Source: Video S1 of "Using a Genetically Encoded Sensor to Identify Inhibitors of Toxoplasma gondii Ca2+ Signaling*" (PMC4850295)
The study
The authors use fluorescent calcium indicators to study calcium signalling in the parasite Toxoplasma gondii, which lives inside host cells within a parasitophorous vacuole, and to screen for compounds that alter this signalling.

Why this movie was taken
It is part of the basic description of how parasites inside host cells behave when given zaprinast, a phosphodiesterase inhibitor. RH strain parasites expressing the calcium sensor GCaMP5 (green, brighter when cytosolic calcium rises) were transfected with p30-DsRed (red), a constitutively secreted fusion protein that accumulates in the parasitophorous vacuole and is used to monitor the integrity of the vacuole membrane. They infected human fibroblasts about 20 h earlier; the host cells carry no label. Single merged view, widefield epifluorescence at 37 °C, in Ringer's solution with 100 µM zaprinast. The methods give one image every 5 s after zaprinast addition; the last frame is stamped 200 s. Scale bar 10 µm.

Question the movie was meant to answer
After zaprinast is added, do the parasites' calcium signal, the distribution of the red vacuole marker, and the parasites themselves change, and if so when and how?

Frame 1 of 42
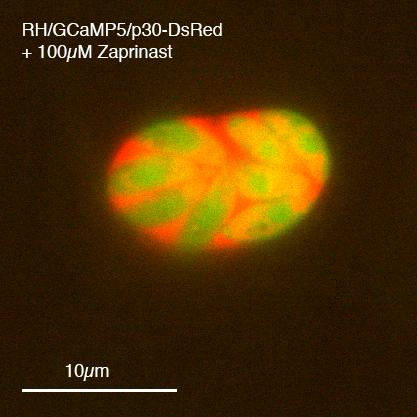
A clone of *Toxoplasma* tachyzoites is still replicating quietly inside an intact parasitophorous vacuole, within an unlabelled fibroblast. About eight parasites can be made out, as expected from roughly three rounds of division in 20 h, packed into a compartment about 14 µm long with several arranged radially, like a rosette.

The parasites secrete p30-DsRed, probably through their constitutive dense-granule pathway, into the vacuole, where it fills the wedges between them and stops sharply at the vacuole's edge. The host cytoplasm around it is dark, so the membrane is holding the protein in. DsRed overlapping the parasite bodies is probably vacuolar light from above and below, plus protein still in transit.

GCaMP5 is modest throughout the parasites and nearly even along each body, consistent with low resting calcium. The round spot that stands out in several is probably the nucleus. It shows mainly because secreted DsRed is kept out of it, while GCaMP5 there is only slightly brighter, so it is not a local calcium release.

From other work, zaprinast is thought to block cGMP breakdown, which activates the parasite kinase PKG and releases stored calcium (PMC9624417). Calcium then drives microneme secretion, including the pore-forming protein PLP1 that permeabilises the vacuole membrane (PMC9113570), and switches on the motility needed for egress. The experiment tests whether calcium rise, DsRed loss and parasite movement follow, and in what order.

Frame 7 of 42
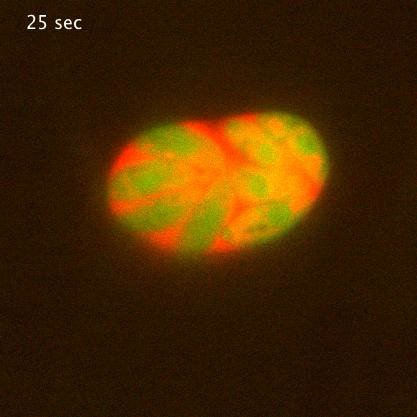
The parasites have not yet mounted a visible calcium response 25 s into the zaprinast recording. GCaMP5 stays near its starting level in every parasite, if anything slightly dimmer, which is more likely bleaching or a small focus shift than a real fall in calcium. The vacuole membrane still holds its contents: p30-DsRed fills the same wedges between parasites, with a sharp outer boundary and no spread into the host cytoplasm. The parasites keep their radial packing, and none glides or twists.

This quiet period is a lag, probably the time zaprinast needs to cross the host and vacuole membranes and for cGMP to build up enough for PKG to trigger calcium release; the movie shows neither step directly.

From about 10 s, small DsRed spots and unlabelled patches become clearer within or beside some parasites. These could be secretory compartments or organelles that exclude the sensor, but a slight change of focal plane would also reveal them, so they are not evidence of signalling.

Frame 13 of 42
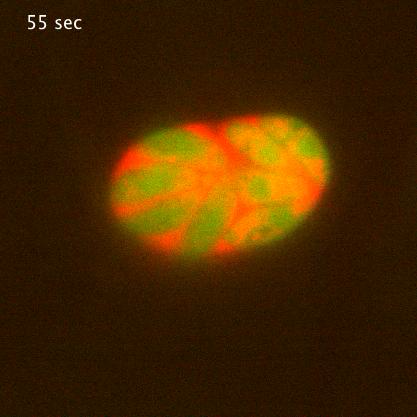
The parasites are still in the lag phase at 55 s: zaprinast has produced no calcium rise, loss of the vacuole barrier or movement. GCaMP5 has fallen smoothly in all eight parasites, by about a fifth since the start, and none departs from that shared decline. A slope common to every cell fits bleaching, perhaps with slow focus drift, better than a calcium change, and it sets the baseline against which any response must be judged. The vacuole membrane still retains p30-DsRed in the same wedges with no halo outside, and each parasite keeps its place and orientation.

The one local change is in a parasite at the vacuole's edge, where small unlabelled patches and DsRed spots rearrange over these 30 s. These may be organelles or secretory compartments moving, though a focus shift remains possible.

The delay suggests that any cGMP build-up has not yet pushed calcium release past a detectable threshold, but the movie does not report cGMP or PKG activity.

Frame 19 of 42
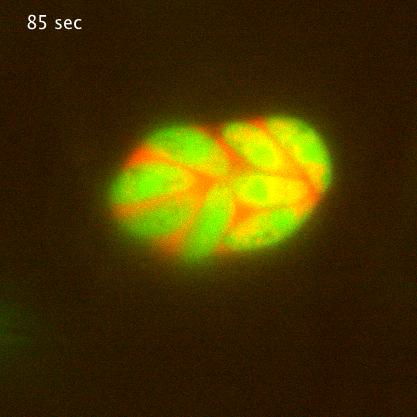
The parasites have now answered zaprinast with a large calcium rise, ending a lag of about a minute. At 60 s GCaMP5 is strongest in one parasite at the vacuole's far end, about two-thirds above its level 5 s earlier, but the four parasites in the opposite half are already up by roughly a fifth to a half. By 65 s that half is at the top of the display range and the rest have followed; by 70 s the whole clone is there, so individual peaks cannot be ranked. GCaMP5 then falls, sooner in the opposite half, but stays well above baseline in every parasite at 85 s. Onsets within about 5 s could mean that each parasite crosses its own release threshold at nearly the same moment, probably through PKG-driven store release, or that a signal is shared: in other work, vacuole-mates joined at the residual body exchange proteins rapidly (PMC6372287). The decline probably reflects calcium pumping.

The vacuole still confines p30-DsRed, so calcium precedes any detectable breach. The wedges in the half where most parasites had already begun to rise at 60 s grow duller and narrower from about 70 s, but no DsRed appears outside the vacuole, so this could be bleaching, a focus change or displacement by the parasites. None has left its place.

A faint, out-of-focus GCaMP5 object crosses nearby from 65 s, perhaps a parasite from another vacuole.

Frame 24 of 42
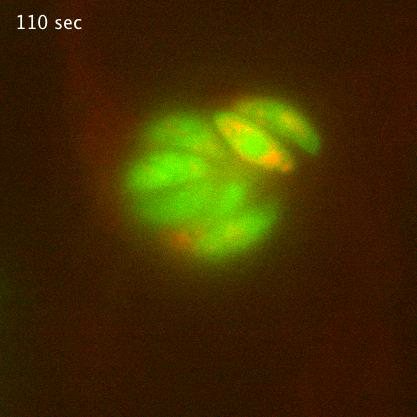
The vacuole membrane has now been breached, and the parasites start to move only afterwards. The first leak is visible at 90 s: a plume of p30-DsRed spreads into the fibroblast from one side of the vacuole, while most of the protein is still in the wedges. By 95 s the half beside the plume has lost much of its DsRed and the opposite half begins to empty; by 100–105 s the filled wedges have largely disappeared and a faint haze extends through the surrounding host cell. Loss matched by spread points to leakage rather than bleaching, and its one-sided start suggests the membrane opened locally. It begins about 30 s after the first calcium rise, a delay that fits microneme secretion and PLP1 action, though neither is visible.

GCaMP5 is still falling at 90 s, then rises again in all eight parasites at 95 s, one frame after the leak appears. Calcium entering from the newly connected host cytoplasm is a plausible source: other work proposes that permeabilisation exposes parasites to outside calcium and amplifies their signal (PMC9113570). Renewed store release is also possible.

The parasites hold their rosette until about 100 s; then those at one end draw apart, and by 110 s two lie apart with slender bodies while others shift position and focus, consistent with motility switching on. DsRed remaining as spots and patches beside the nucleus supports the earlier idea of protein in the secretory pathway.

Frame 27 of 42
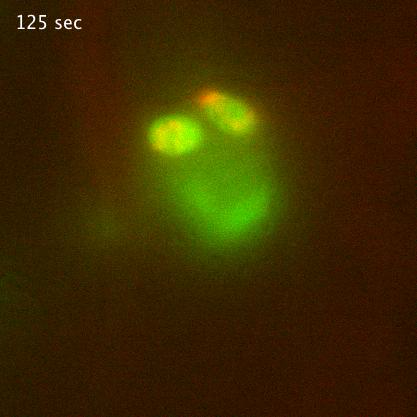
The parasites are now dispersing, as motility takes over from the breach of the vacuole. One at the rosette's edge slides about 4–6 µm along it between 110 and 120 s, taking its DsRed patches with it, a speed near 0.5 µm/s that fits gliding. It stands clear of the group at 120 s and is only a faint blur by 125 s. The outermost of the two that had separated blurs at 115 s. It may have left along the optical axis, or moved round its neighbour to become the round, DsRed-rich parasite that comes into focus beside it at 120 s; 5 s sampling cannot tell. The fibroblast's membrane is unlabelled, so crossing the vacuole boundary is clearer than exit from the host.

Two parasites remaining in focus now look short and rounded, more likely tilted as they twist than truly shortened. Their GCaMP5 stays high, consistent with calcium sustaining actin-myosin gliding through calcium-dependent kinases. The dimmer signal in the others is mostly defocus, so it cannot be read as calcium falling.

No DsRed refills the vacated space. What remains travels with the parasites around the nucleus, as expected for protein in the ER and secretory pathway. Its apparent bias toward one tip may only mean that a moving parasite shifted between the two marker exposures.

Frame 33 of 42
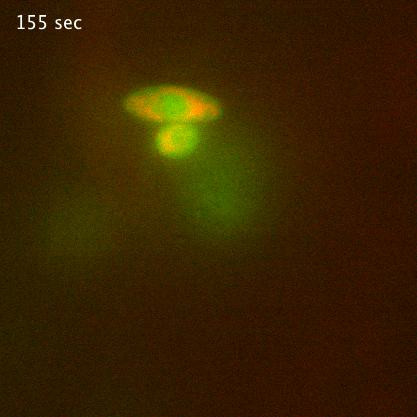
The two parasites left in focus come to rest while their GCaMP5 drifts down, as the rest of the clone becomes harder to see. One turns from its tilted pose to its full length of about 6 µm by 135 s, supporting the earlier reading of tilt rather than shortening, and then shifts by less than 0.5 µm. Its neighbour stays round, about as wide as the first parasite's body, so it is probably standing on end.

Between 130 and 155 s GCaMP5 dims by about 10–15% in both, while their outlines stay sharp and DsRed persists. Defocus is therefore unlikely, and calcium may be returning toward rest by pumping into stores or out of the cell. A fade this slow, however, is close to the one all parasites showed before they responded, so bleaching could explain much of it. Waning calcium could be what lets gliding lapse, but these parasites may also simply be trapped.

The blurred group beside them fades by about half, and from 145 s a faint patch appears on the far side of the old vacuole, probably parasites moving away or changing focus.

DsRed flanks a DsRed-free nucleus on both sides in the resting parasite, as expected for ER.

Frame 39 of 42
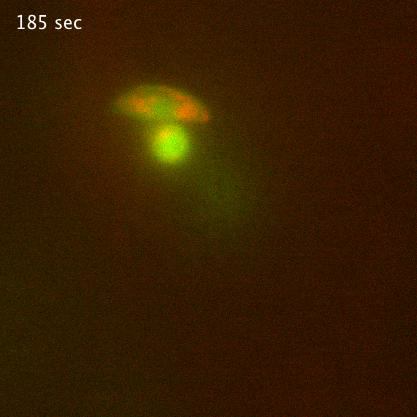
The two remaining parasites now behave independently: calcium appears to rise again in the round one but not in its neighbour. GCaMP5 drops in both between 155 and 160 s, a shared step that could be optical. In the round parasite it then climbs from 170 s to about 40% above its 160 s level by 180–185 s, while its DsRed does not brighten. A new calcium oscillation is therefore likely, although a change in tilt or focus along an upright body could add sensor light. Its DsRed patches shift around the nucleus between 160 and 170 s, as the calcium rise begins, and hold their places from 175 s. This fits a brief turn on its long axis, but 5 s sampling cannot show continuous twirling.

Its long neighbour holds nearly level from 160 to 180 s and is slightly dimmer at 185 s. From about 170 s it curves into the crescent typical of tachyzoites, by flexing or rolling, and moves only about 1 µm. A rise in one beside a flat signal in the other argues for control within each cell rather than a shared stimulus or lamp change. In other work, calcium oscillates in gliding tachyzoites (PMC8683080).

The blurred group keeps fading, and the distant patch drifts off slowly and is lost by 185 s, consistent with parasites still dispersing.

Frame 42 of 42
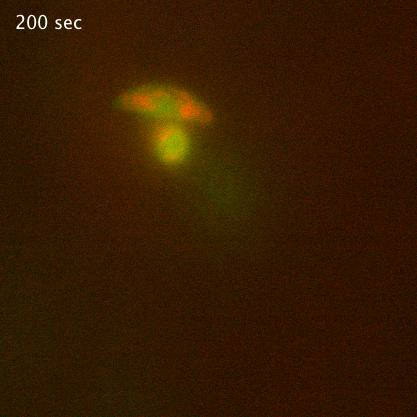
The round parasite is ending its calcium oscillation: GCaMP5 falls by about a third from 185 to 200 s, to slightly below its level before the rise, while its DsRed patches persist and a DsRed-poor region, probably the nucleus, shows through again. A rise and fall within roughly 40 s favours real calcium release and clearance over bleaching, and the nearly fixed outline makes defocus a weaker explanation. Its DsRed patches stay where they have been since 175 s, so the turn seen earlier ended while calcium was still near its peak. Turning in this parasite thus accompanied the start of the calcium rise and did not last as long as the raised calcium, although one short episode cannot establish a link.

Its crescent-shaped neighbour remains dim in GCaMP5 and shifts by well under 1 µm, so these two have not left the site by 200 s, whether held there or simply not gliding. The blurred group nearby persists faintly.

DsRed never refills the vacated vacuole. Across the movie, calcium rises at 60–70 s, the vacuole starts to leak at about 90 s and dispersal follows from 100–105 s. This order supports calcium acting upstream of egress, without by itself proving cause.

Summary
A clone of about eight *Toxoplasma* tachyzoites sat as a rosette in an intact vacuole, whose membrane kept secreted p30-DsRed out of the fibroblast cytoplasm. For 55 s in zaprinast the parasites showed no response, only a slow shared fade of GCaMP5 that fits bleaching. A calcium rise then appeared at 60 s, strongest in one parasite but already under way in the opposite half, and filled the clone by 65–70 s before partly falling. The vacuole began leaking from one side at 90 s. GCaMP5 rose again in all eight parasites at 95 s, and by 100–105 s the DsRed-filled wedges had largely disappeared and a faint haze had spread into the host. Parasites drew apart from 100–105 s and dispersed. Two stayed near the site to 200 s; their GCaMP5 drifted down from 130 s, partly perhaps by bleaching, and one apparently rose again at about 165–185 s before declining.

From other work, zaprinast is thought to raise cGMP, activating PKG and calcium release (PMC9624417); calcium then triggers microneme secretion, including PLP1, and gliding (PMC9113570). The movie shows the calcium rise, leakage and dispersal, but not cGMP, PKG, secretion or PLP1.

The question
Yes, all three change, in order. Calcium rises first (frames 14–16, 60–70 s), after a quiet lag (frames 1–13). DsRed is still confined at 85 s (frame 19), first appears outside the vacuole at 90 s (frame 20), drops sharply at 95 s and is largely lost from between the parasites by 100–105 s (frames 21–23). Separation follows from frames 22–23, is plain at 110 s (frame 24), and dispersal continues through frames 25–33.

The movie answers when clearly, for this one vacuole, to within about 5 s. A second zaprinast recording from the same study, with GCaMP6f and several vacuoles, shows a similar lag, with calcium rising at 50–60 s in most vacuoles and parasites spreading out later. It answers how only partly: the order fits calcium acting upstream of leakage and motility, but there is no untreated control or calcium block, and the unlabelled host membrane hides the final exit.

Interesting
1. Calcium rose almost, but not quite, together: at 60 s one parasite was well ahead, the opposite half was partway up and the others had barely begun. Each may cross its own threshold, or a signal may pass between them through the residual body, which allows rapid protein exchange in other work (PMC6372287), or through the vacuole. The unevenness at 60 s is clear, but the true order within 5 s is not, and its cause is unknown. Faster imaging, with laser cutting of bridges, could test this.

2. A second GCaMP5 rise came one frame after the leak first showed. Calcium may enter once the vacuole is open, as proposed elsewhere (PMC9113570), or stores may release again. The order is clear at 5 s sampling, causation uncertain. Buffering host calcium, changing external calcium, or using PLP1-deficient parasites, with a separate leak marker, would help.

3. Two adjacent parasites, under the same drug, diverged after 160 s: one apparently oscillated, turning briefly as its calcium began to rise, while the other stayed dim and moved only about 1 µm. Oscillators may be set within each cell. Confidence is moderate, because tilt, focus and bleaching affect GCaMP5. Ratiometric, volumetric imaging of many egressed parasites would test it.

